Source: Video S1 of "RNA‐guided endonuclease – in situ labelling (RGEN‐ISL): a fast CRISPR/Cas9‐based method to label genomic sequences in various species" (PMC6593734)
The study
The authors develop a way to label chosen DNA sequences in fixed nuclei and chromosomes without denaturing the DNA. A nuclease-dead Cas9 protein (dCas9) carries a two-part guide RNA with a fluorescent dye on its tracrRNA. They test it on repeated sequences in several species.

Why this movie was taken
To watch the labelling reaction itself. Isolated, formaldehyde-fixed Nicotiana benthamiana nuclei were dried on a coverslip and rinsed. The ready-made dCas9–RNA complex, targeting the telomere repeat TTTAGGG, was added, and imaging started immediately, with no wash step. The nuclei are fixed, not living. One nucleus is shown in a single panel. Red is most likely the ATTO 550 dye on the guide RNA (dye not named for this movie); no DNA counterstain is evident in the frames supplied. Wide-field time-lapse. The printed clock appears to run from about 3 min 00 s to 9 min 40 s; its zero point is not explained. Some frames are repeats. Scale bar 2 µm.

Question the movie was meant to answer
How does the red fluorescence in the nucleus change over time after the complex is added, and where?

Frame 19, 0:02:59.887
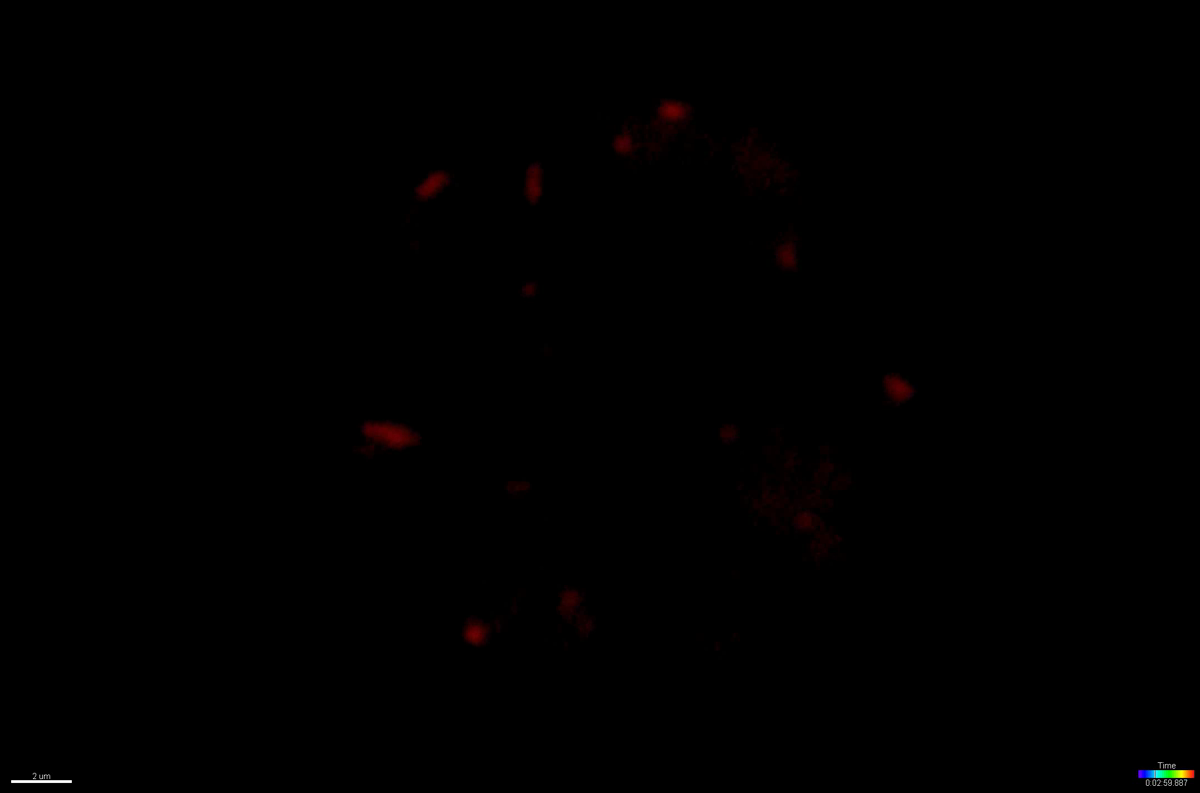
The system is a fixed *N. benthamiana* nucleus, whose chromatin is crosslinked and inert, meeting a probe that can still read double-stranded DNA. Each chromosome ends in a telomere, an array of TTTAGGG repeats that runs to 60–160 kb in *Nicotiana* (PMC5599988). From other work, *S. pyogenes* dCas9 recognises an NGG PAM, which the repeat's GGG supplies, opens the adjacent duplex and lets its guide RNA pair with one strand. Because it cannot cut, it stays bound, and a repeat array can collect many dye-carrying complexes into a visible focus. Changing signal should therefore report probe arrival and binding, not living telomere dynamics.

The onset is recorded. Nothing shows at clock zero; two foci at the nuclear rim become visible at about 0:30, five by 1:00, eight by 1:30 and about thirteen by 3:00, each brightening where it appeared. The rim foci come first and the few interior ones only after about 2:20. Arrays with more repeats, easier access or better focus would cross the display's black level sooner, so this need not be the true order of binding.

The foci trace a ring about 18 µm across, as expected if telomeres lie largely near the nuclear periphery, as they do in live leaf nuclei of this species (PMC5599988). With 2n = 38, 76 chromosome ends are expected before replication, so many are probably clustered, too faint or out of focus. Grainy patches, appearing from about 2:00, may be loosely bound probe or out-of-focus signal. Unbound complex remains below visibility.

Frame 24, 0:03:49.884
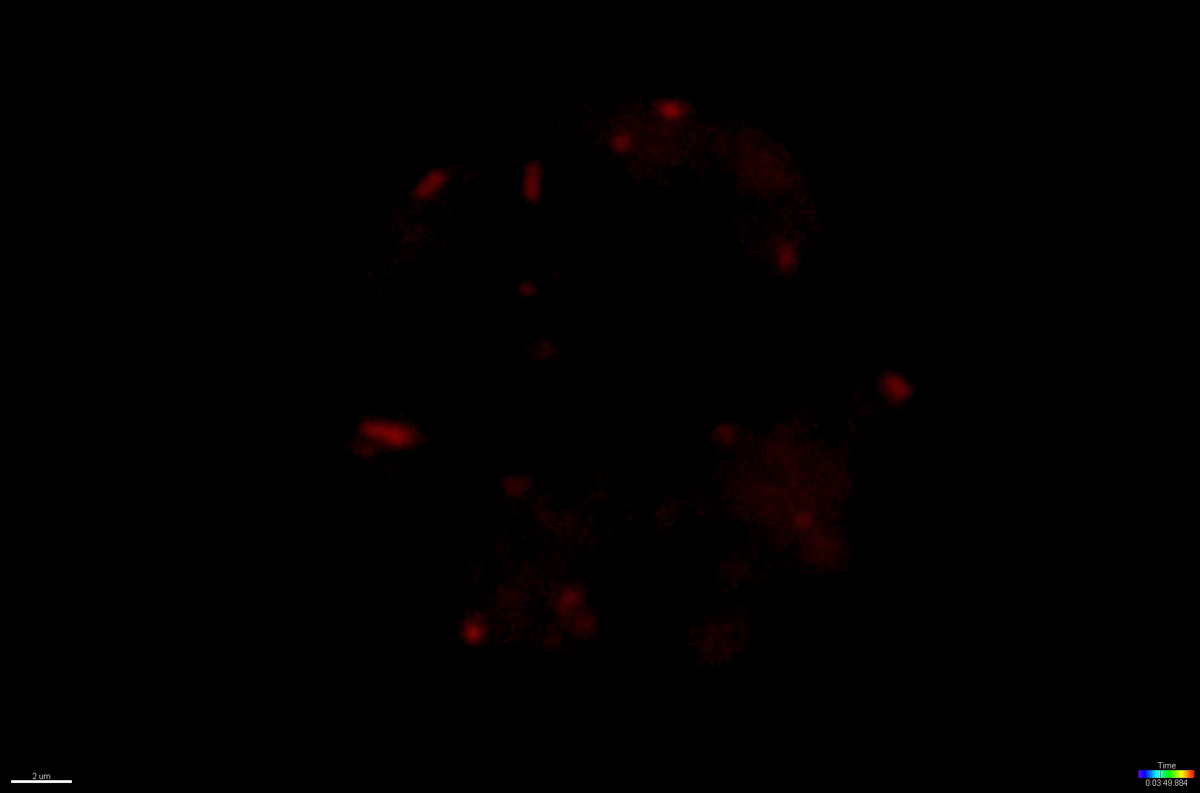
Probe is still accumulating in the fixed nucleus, and over these 50 seconds total signal nearly triples, mostly because it spreads into regions between the foci. The established foci keep their positions. The brightest rim foci gain only about 20% or less, whereas several fainter ones gain half or more, as expected if more dCas9 complexes are still filling repeat arrays held in place by crosslinking. A weak interior focus, barely detectable before, is now distinct, perhaps a telomere with fewer repeats, slower access or a position out of focus.

The diffuse signal changes more: the larger patch fills in steadily to about 5 µm across, haze joins foci along part of the rim, and fainter patches emerge among the foci on the opposite side. Complexes are probably lingering nonspecifically on chromatin. Sampling of PAM sites alone would explain a steady climb poorly, because in bacteria dCas9 leaves each PAM within tens of milliseconds (PMC6685946). Out-of-focus telomeres or retention in a nucleolus could also contribute. Some apparent spread may be signal crossing the display's black level. The surroundings stay fully black, so the visible gain is nuclear, although a rise in free probe below that level would not show.

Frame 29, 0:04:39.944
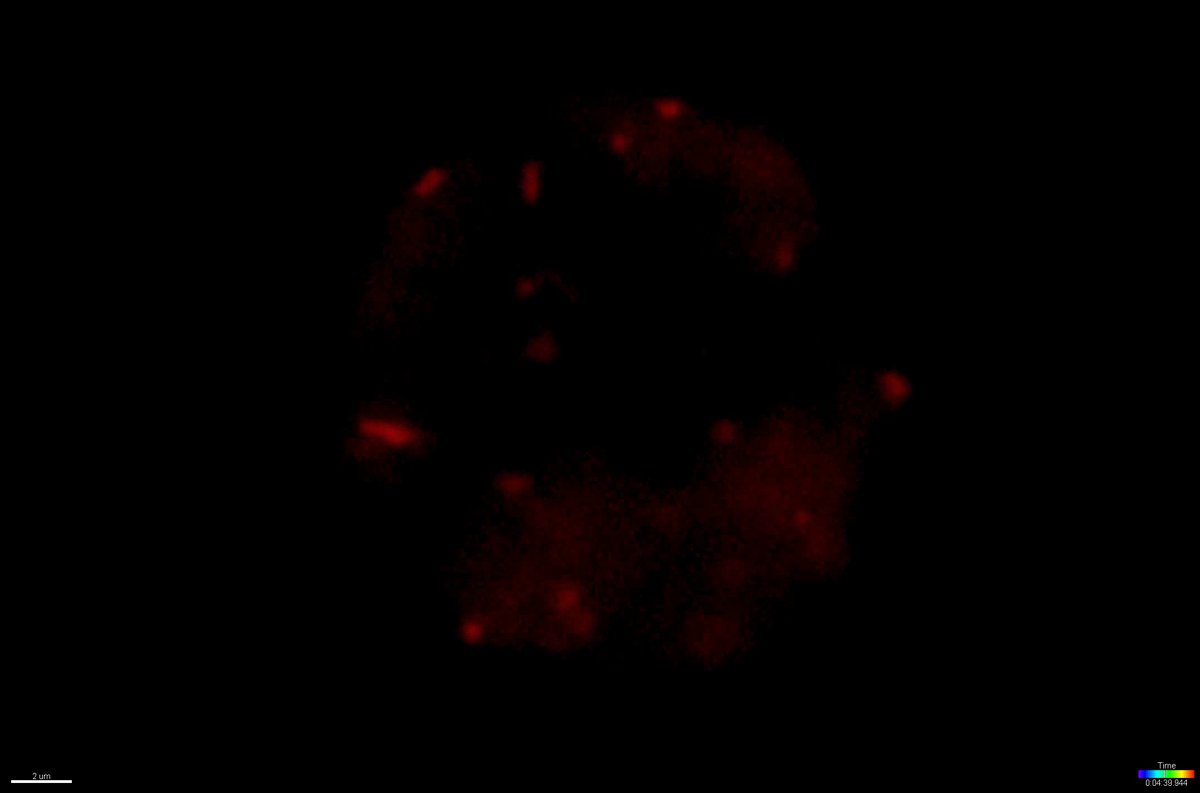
The fixed nucleus is still taking up probe, and total signal doubles again in 50 seconds, but most of the gain is now between the telomeres. Most of the bright rim foci hold position and gain little above the haze, and the one at the broad haze's outer corner already weakens. Their accessible repeats may be nearing full occupancy, or photobleaching may be offsetting new binding. The four interior foci, the last to appear, still brighten, by about a fifth to over a half, and a faint, thin arc emerges beside one of them. Labelling is therefore not synchronous: late sites are filling while early ones have stopped gaining.

Diffuse signal rises steadily: the two patches on one side merge into a broad band, and haze thickens along two stretches of the opposite rim. This probably reflects complexes held weakly on bulk chromatin or short off-target repeats, plus out-of-focus telomeres. It appears where haze was already faintest, as expected if more signal is clearing the display's black level rather than a front advancing inward.

The spread makes nucleolar retention a less likely explanation for the haze. Much of the interior stays dark and could include a nucleolus, but without a DNA stain poorly labelled chromatin remains possible.

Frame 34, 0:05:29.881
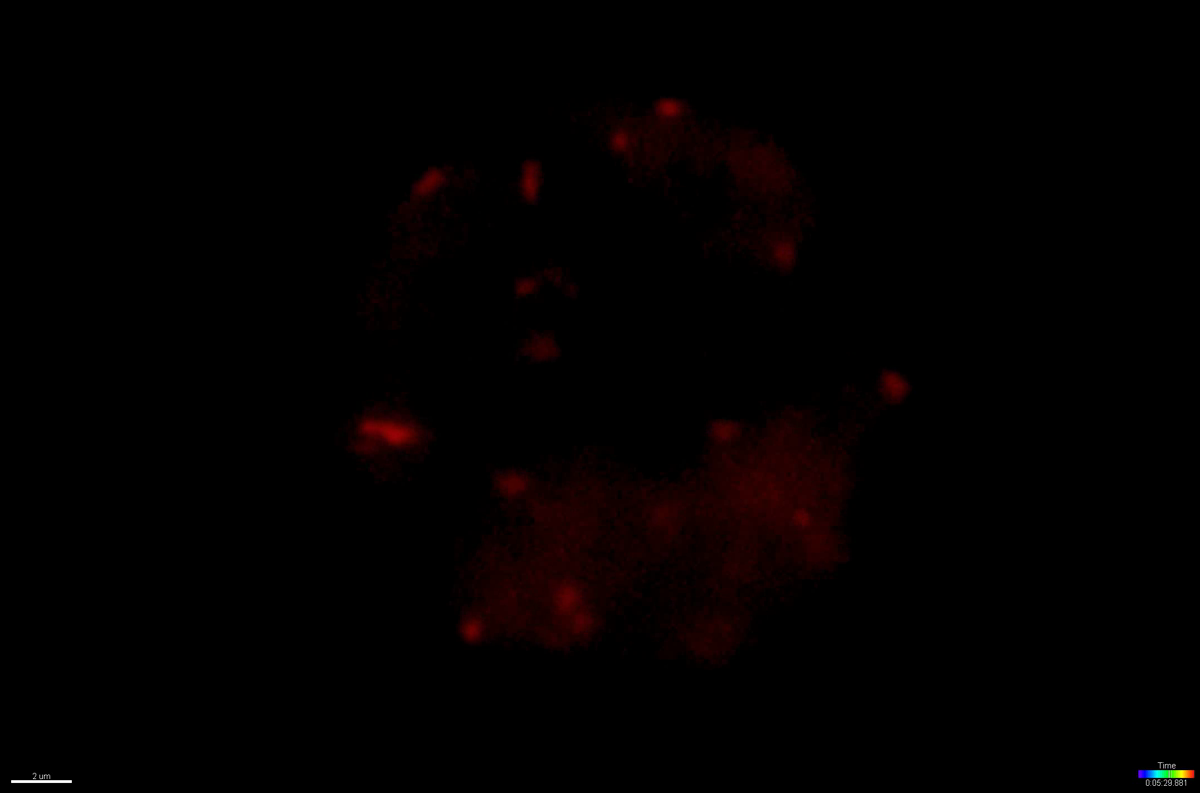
Probe uptake pauses: the nucleus holds almost the same total signal throughout these 50 seconds, after doubling in the previous 50. The telomeric foci keep their positions and most change little, so new binding there is roughly balanced by bleaching or unbinding. Two of the earliest rim foci, the outlying one and the one at the broad band's outer corner, dim by about a tenth. In live *N. benthamiana*, telomere-bound dCas9 showed no recovery for 30 minutes after bleaching (PMC5599988), so exchange is slow and bleaching is the likelier cause of dimming, if fixed chromatin behaves alike. Because unbound complex was never washed away, simple exhaustion of probe seems less likely than accessible repeats filling up, although this movie cannot separate the two. Some interior foci still gain slightly and the arc persists.

The diffuse signal no longer rises everywhere. It fills more of the gap within the broad band, yet thins along both stretches of the opposite rim and between the band and the outlying focus. Weakly held complexes could be lost there while repeat-bound ones stay. Opposite changes in one nucleus do not fit uniform bleaching alone. Several sharp foci keep their widths, so a loss of focus across the whole nucleus is unlikely; a slight tilt, or haze slipping under the black level, remains possible.

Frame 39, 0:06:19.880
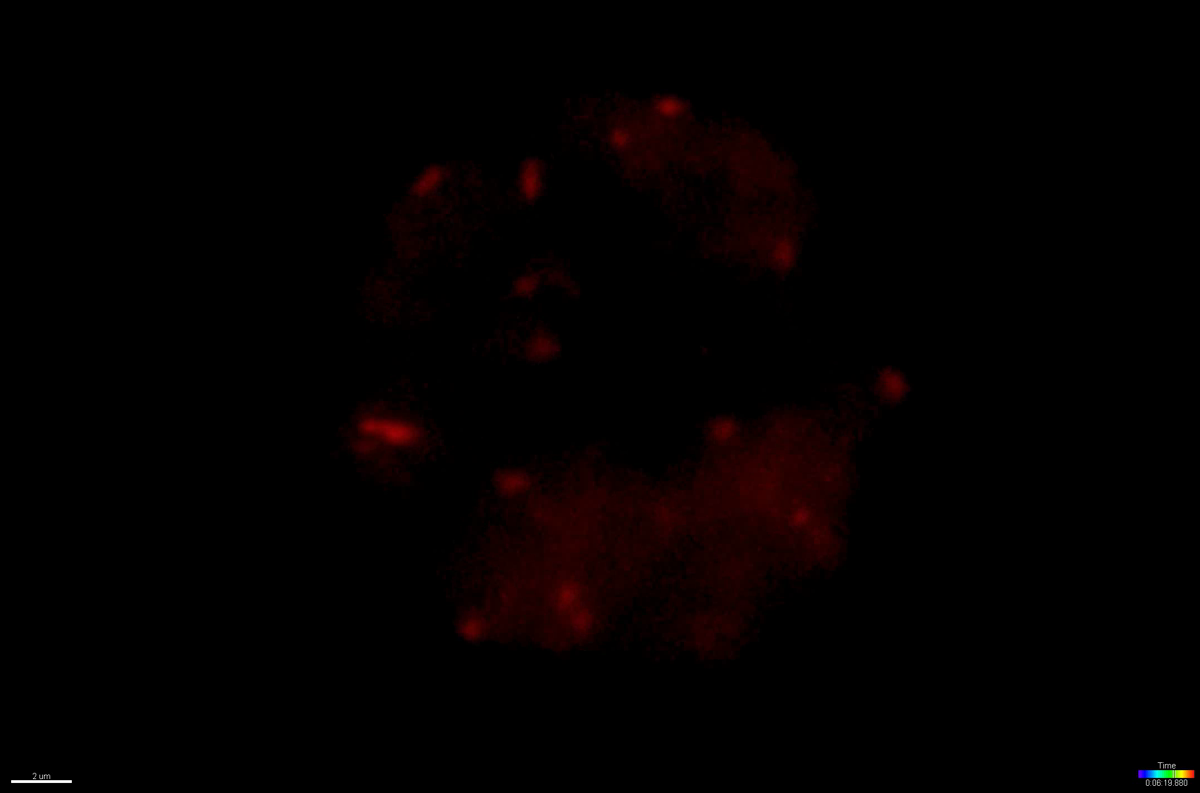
The fixed nucleus slowly resumes probe uptake between its telomeres after the pause, with total signal up by about a quarter. Haze evens out across the broad band and returns along both stretches of the opposite rim, fully on one and only partly on the other. So the thinning there did not last, which points to a fluctuation in focus or near the black level more than to steady loss of weakly held complexes.

The telomeric foci hold position but no longer behave alike. The two earliest to appear dim by a further tenth or so, the longest rim focus stays level, and the interior foci brighten modestly, helped partly by haze around them. Photobleaching should act on all of them, so sites that hold or gain signal are probably still adding complexes, while the earliest sites have little room for more.

New haze also gathers faintly beside the lower of the two interior foci. The thin arc beside its neighbour persists. A tiny spot in the dark interior recurs at one place, perhaps a weakly labelled telomere, though it is too faint to be sure.

Low-affinity contacts with chromatin probably keep accumulating in the unwashed probe. Rising free or out-of-focus probe could contribute, but the surroundings and much of the interior remain dark.

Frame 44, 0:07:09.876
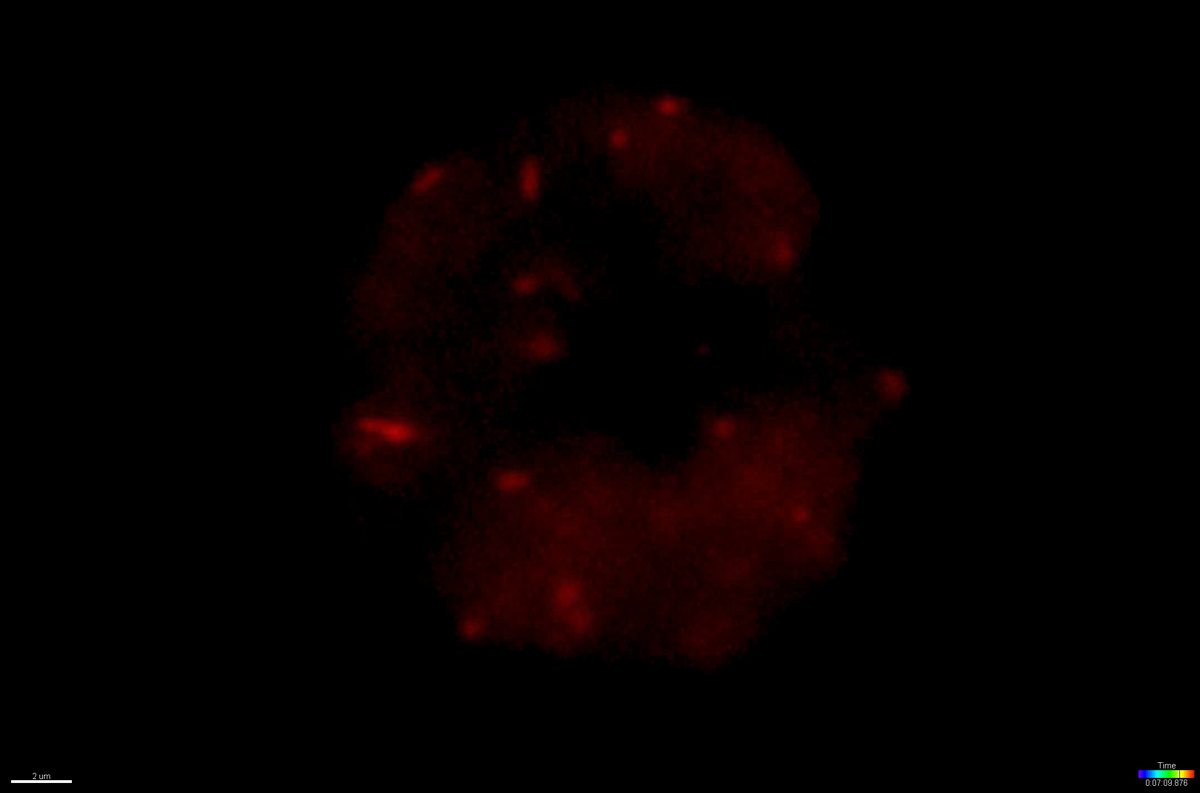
The fixed nucleus takes up probe quickly again, now mostly as a weak, nucleus-wide signal: total signal rises by about 70% in 50 seconds, ending the pause between about 4:40 and 6:00. The haze climbs throughout, filling in along the rim that had least and reaching inward to the two interior foci, so much of the nuclear outline emerges. Several foci do lie on that edge, supporting the earlier inference of peripheral telomeres.

The foci gain little beyond this haze. The longest rim focus and the interior foci hold their contrast, whereas several early rim foci stand out about 10–15% less than at 6:20. Bleaching at sites already near their limit would explain that.

A central region about 9 µm across stays dark, and its border sharpens as the surroundings fill. It may be DNA-poor, perhaps a nucleolus, which fits complexes lingering on bulk chromatin rather than free probe rising everywhere. Three foci and the arc lie near its border. In Arabidopsis, telomeres associate with the nucleolus (PMC3436855), but in live *N. benthamiana* leaf nuclei they lie mainly toward the envelope (PMC5599988), so a nucleolar association here is a guess. The tiny spot within the dark region is slightly clearer and in the same place, so it is probably real, perhaps a weak telomere above or below.

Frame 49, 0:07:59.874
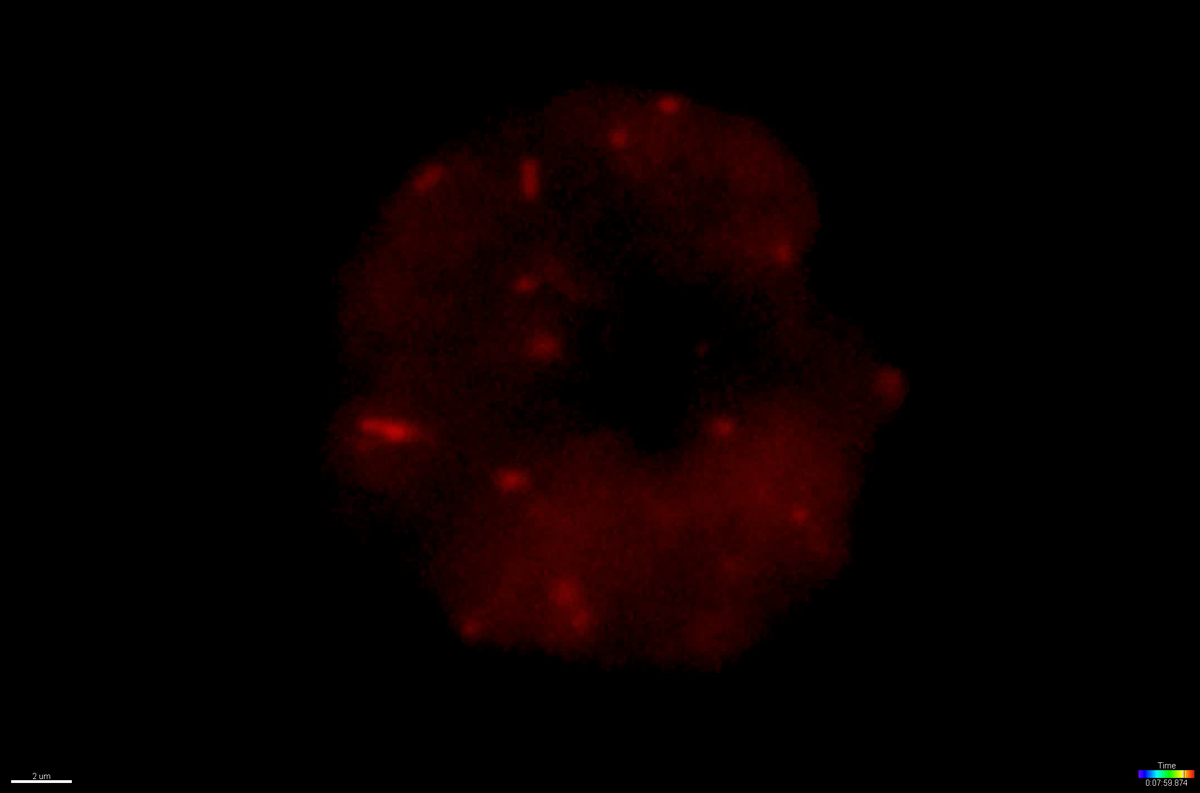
The fixed nucleus keeps gaining probe between its telomeres, and the haze now outlines almost the whole nucleus. It rises gradually, closing the gap in the rim beside the outlying focus. That focus now joins the nuclear body, so it is probably a peripheral telomere rather than debris.

The telomeric foci hold position, but their fates diverge. The interior foci look brighter, yet most of that gain is the haze rising beneath them; above the haze they change little. The first two foci to appear have lost much of their contrast: the outlying one stands out about a third less than at its best, and the one at the broad band's outer corner about half. Photobleaching of long-resident complexes at full sites is the likeliest cause, with a slight local focus shift also possible at the corner. Sites that hold their contrast under the same light are probably still adding complexes.

The central dark region shrinks as grainy signal enters its margins, so its earlier border was partly a display threshold and some of that area is probably weakly labelled chromatin. A core about 4 by 6 µm stays dark, still compatible with a nucleolus. The tiny spot persists, now close to the haze, which makes a weak telomere in chromatin beside the core more plausible. Rising out-of-focus probe could contribute, but the surroundings remain dark.

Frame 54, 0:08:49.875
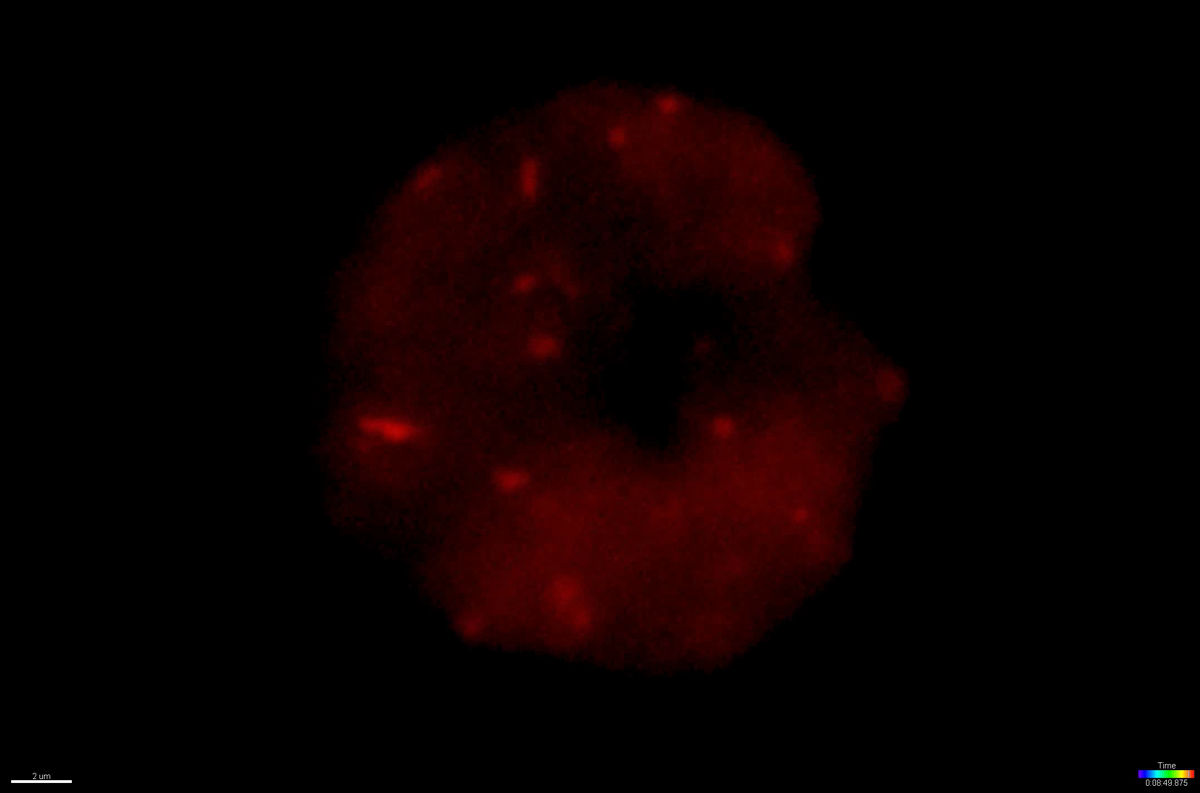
The fixed nucleus is still taking up probe on bulk chromatin, so the telomeres are losing contrast without losing their places. Haze thickens gradually through most of the nucleus, including the gap between the elongated rim focus and the broad band, while no focus clearly brightens above it. The elongated rim focus and the interior foci keep their contrast. The outlying focus, by comparison, stands out nearly a third less than 50 seconds earlier, and even its total brightness falls although haze is rising around it. Contrast also falls by about 15% at two other early rim foci. A drop in total brightness cannot come from the haze, which supports bleaching, or less likely slow release, of repeat-bound complexes at sites already near their limit. Where the nuclear edge was already sharp it does not move, so the filling-in is added signal rather than swelling.

The dark core narrows to about 3 by 5 µm, mostly from the side of the two interior foci, and becomes irregular. That weakens the nucleolus reading, since nucleoli are usually rounded: part of this area is probably thin or poorly labelled chromatin, or it is being covered by out-of-focus light. The tiny spot persists at the core's edge, still compatible with a weak telomere.

